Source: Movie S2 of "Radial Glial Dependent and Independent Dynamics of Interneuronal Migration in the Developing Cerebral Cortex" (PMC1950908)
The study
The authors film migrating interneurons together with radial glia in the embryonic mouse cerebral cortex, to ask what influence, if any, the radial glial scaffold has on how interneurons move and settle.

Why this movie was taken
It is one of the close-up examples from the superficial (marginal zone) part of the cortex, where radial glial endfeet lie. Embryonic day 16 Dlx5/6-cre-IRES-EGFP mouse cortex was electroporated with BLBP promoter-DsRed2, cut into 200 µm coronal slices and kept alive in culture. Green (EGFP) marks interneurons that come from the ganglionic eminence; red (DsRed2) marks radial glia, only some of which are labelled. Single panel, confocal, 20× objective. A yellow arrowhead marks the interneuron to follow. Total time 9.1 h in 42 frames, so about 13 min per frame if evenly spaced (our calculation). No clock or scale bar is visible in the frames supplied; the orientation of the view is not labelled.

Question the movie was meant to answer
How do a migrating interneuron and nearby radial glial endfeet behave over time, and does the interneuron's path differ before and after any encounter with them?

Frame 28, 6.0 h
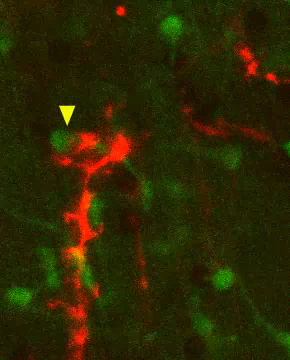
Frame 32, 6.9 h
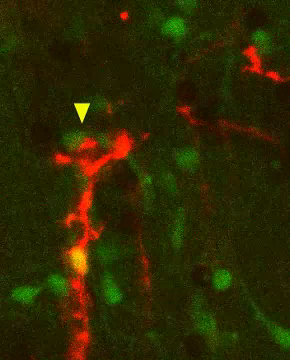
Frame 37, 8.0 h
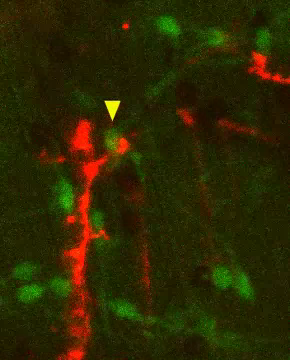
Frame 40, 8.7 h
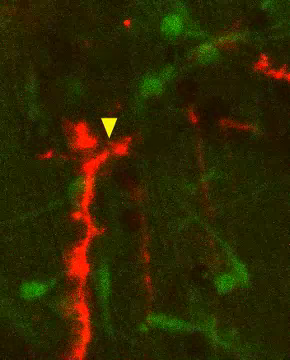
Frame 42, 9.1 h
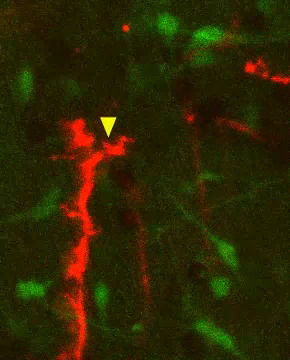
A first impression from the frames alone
Radial glia appears to swell at two separate sites after interneurons that lingered there have left. Seen: the branch under the tracked soma is small at 6.9-7.3 h and is a large bulb from 7.8 h, once the soma has moved off; it stays enlarged to 9.1 h. The shaft site occupied by an interneuron until 7.3 h is narrow at 7.8 h and widens into a broad DsRed2 swelling by 8.0-8.7 h, still present at 9.1 h. Known: radial glial basal processes and endfeet are motile. Inference: prolonged interneuron contact may leave a local after-effect in the glia (calcium signal, adhesion release, cytoplasm inflow), or glia recoil into space the soma had occupied. Alternatives: independent glial dynamics, earlier swellings at the shaft site, or the soma having pushed the glia out of focus.

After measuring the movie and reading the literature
Glial swelling after neuron contact looks coincidental
In one brain-slice movie, one branch of a radial glial cell doubled in brightness as a migrating neuron moved off it, but the second reported swelling mostly formed while its neuron was still there, and across four movies glial patches grew after a neuron left no more often than expected by chance.

Radial glia span the developing cortex and end in branched endfeet near its surface, through which interneurons migrate. The first reader proposed that two places on one labelled glial cell swelled after interneurons that had lingered there left.

The tests most needed, depth and membrane volume, cannot be made from these pictures. What can be measured supports one site of two. The left endfoot branch covered 147-209 px while the tracked soma was on or beside it, then 354-513 px once it moved off, a 2.14-fold rise in signal. That branch had also been growing during contact: it appeared at about frame 20, at the tip of the interneuron's leading process. I had first read that earlier growth as independent of the neuron; it is not clearly so.

The shaft site is weaker. Its red area rose from 268 to 411-486 px with the interneuron still in place, and the mean signal gain after departure is only 1.10-fold, although its shape broadens. A previous visit there was followed by shrinkage. Farther down, a stretch with no green cell nearby since frame 15 grew from 1 to 144 px; the rest of the lower shaft was not a clean control.

Glial patches were then followed after green cells left, in movies S1, S2, S3 and S7, with chance set by swapping green traces among patches. Growth followed 18 of 89 departures against about 25 expected, and 10 of 42 long visits against about 13. An inserted 1.5-fold gain was detected in 29 of 32 settings, so a common effect of that size should have shown. Against this reading, stricter green thresholds gave upward trends in S7 (11 of 20) and S1 (8 of 20), and one setting of 32 reached p=0.038. Overlap in an image is not proof of contact, and a small or rare effect stays possible.

Ordinary endfoot remodelling is the best account. The right branch dims as the left grows while the total stays roughly steady, but without frame-to-frame coupling. Movement of material between branches, or tilting through the focal plane, is inference. Local displacement by the soma remains a fair rival at the left branch.

The source paper describes a 'dynamically active sieve' of endfeet but counts only interneuron responses, and its figure of this movie stops at 7.1 h. A review describes intrinsic swellings of the glial process, and later work links endfoot structure to interneuron organisation. The observation is half right and the inference is not supported.

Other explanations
1. Contact-dependent after-effect, about 8%. For: left-branch timing (1 of 2 sites). Against: 18 of 89 departures with growth versus about 25 expected; shaft rises mainly during occupancy; previous shaft visit followed by shrinkage.
2. Mechanical displacement: soma pushes the branch aside or out of plane, then it relaxes, about 17%. For: left steps up as the soma leaves, right dims as it arrives. Against: right was already falling from about frame 25 and does not recover its former size.
3. Focus, saturation or bleed-through as main cause, about 15%. For: near-saturated red, unknown depth, yellow overlap. Against: static cells steady at frames 35-36.

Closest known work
Nearest, opened: PMC1950908 (source). Same: endfoot branches move and probe interneurons in this very movie. Different: no measurement of glial size after contact. Left as new: only the description that one endfoot shifts its bulk from right to left branch over 9 h.
PMC7822038 (review, passages opened): basal-process swellings containing Trans Golgi Network proteins nucleate microtubules; no link to neuron departure.
PMC9974137 (passages opened): Myh9/Myh10 control endfoot branching and adhesion and so interneuron organisation; effect runs from glia to interneuron.
PMC2976289 and PMC4771444 could not be opened. PMC9974232 and PMC8706707 seen as search openings only. Seven searches showed no report of post-contact radial glial swelling.

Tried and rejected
Corrected by the second check: (a) my claim that the left branch's growth began independently of the interneuron, since it starts as the leading process arrives; (b) the lower shaft as wholly unvisited. The a check p values treated tiles as independent; replaced by within-movie permutation. Segment test on S2: growth after 2 of 17 departures, versus 21% of unvisited windows. First S3 tile test invalid because black borders set the background to zero; cropped and redone. S1 file loops from frame 49, so frames 1-48 used. Whole-field focus jump rejected. Three of 32 settings lacked power for a 1.5-fold gain.

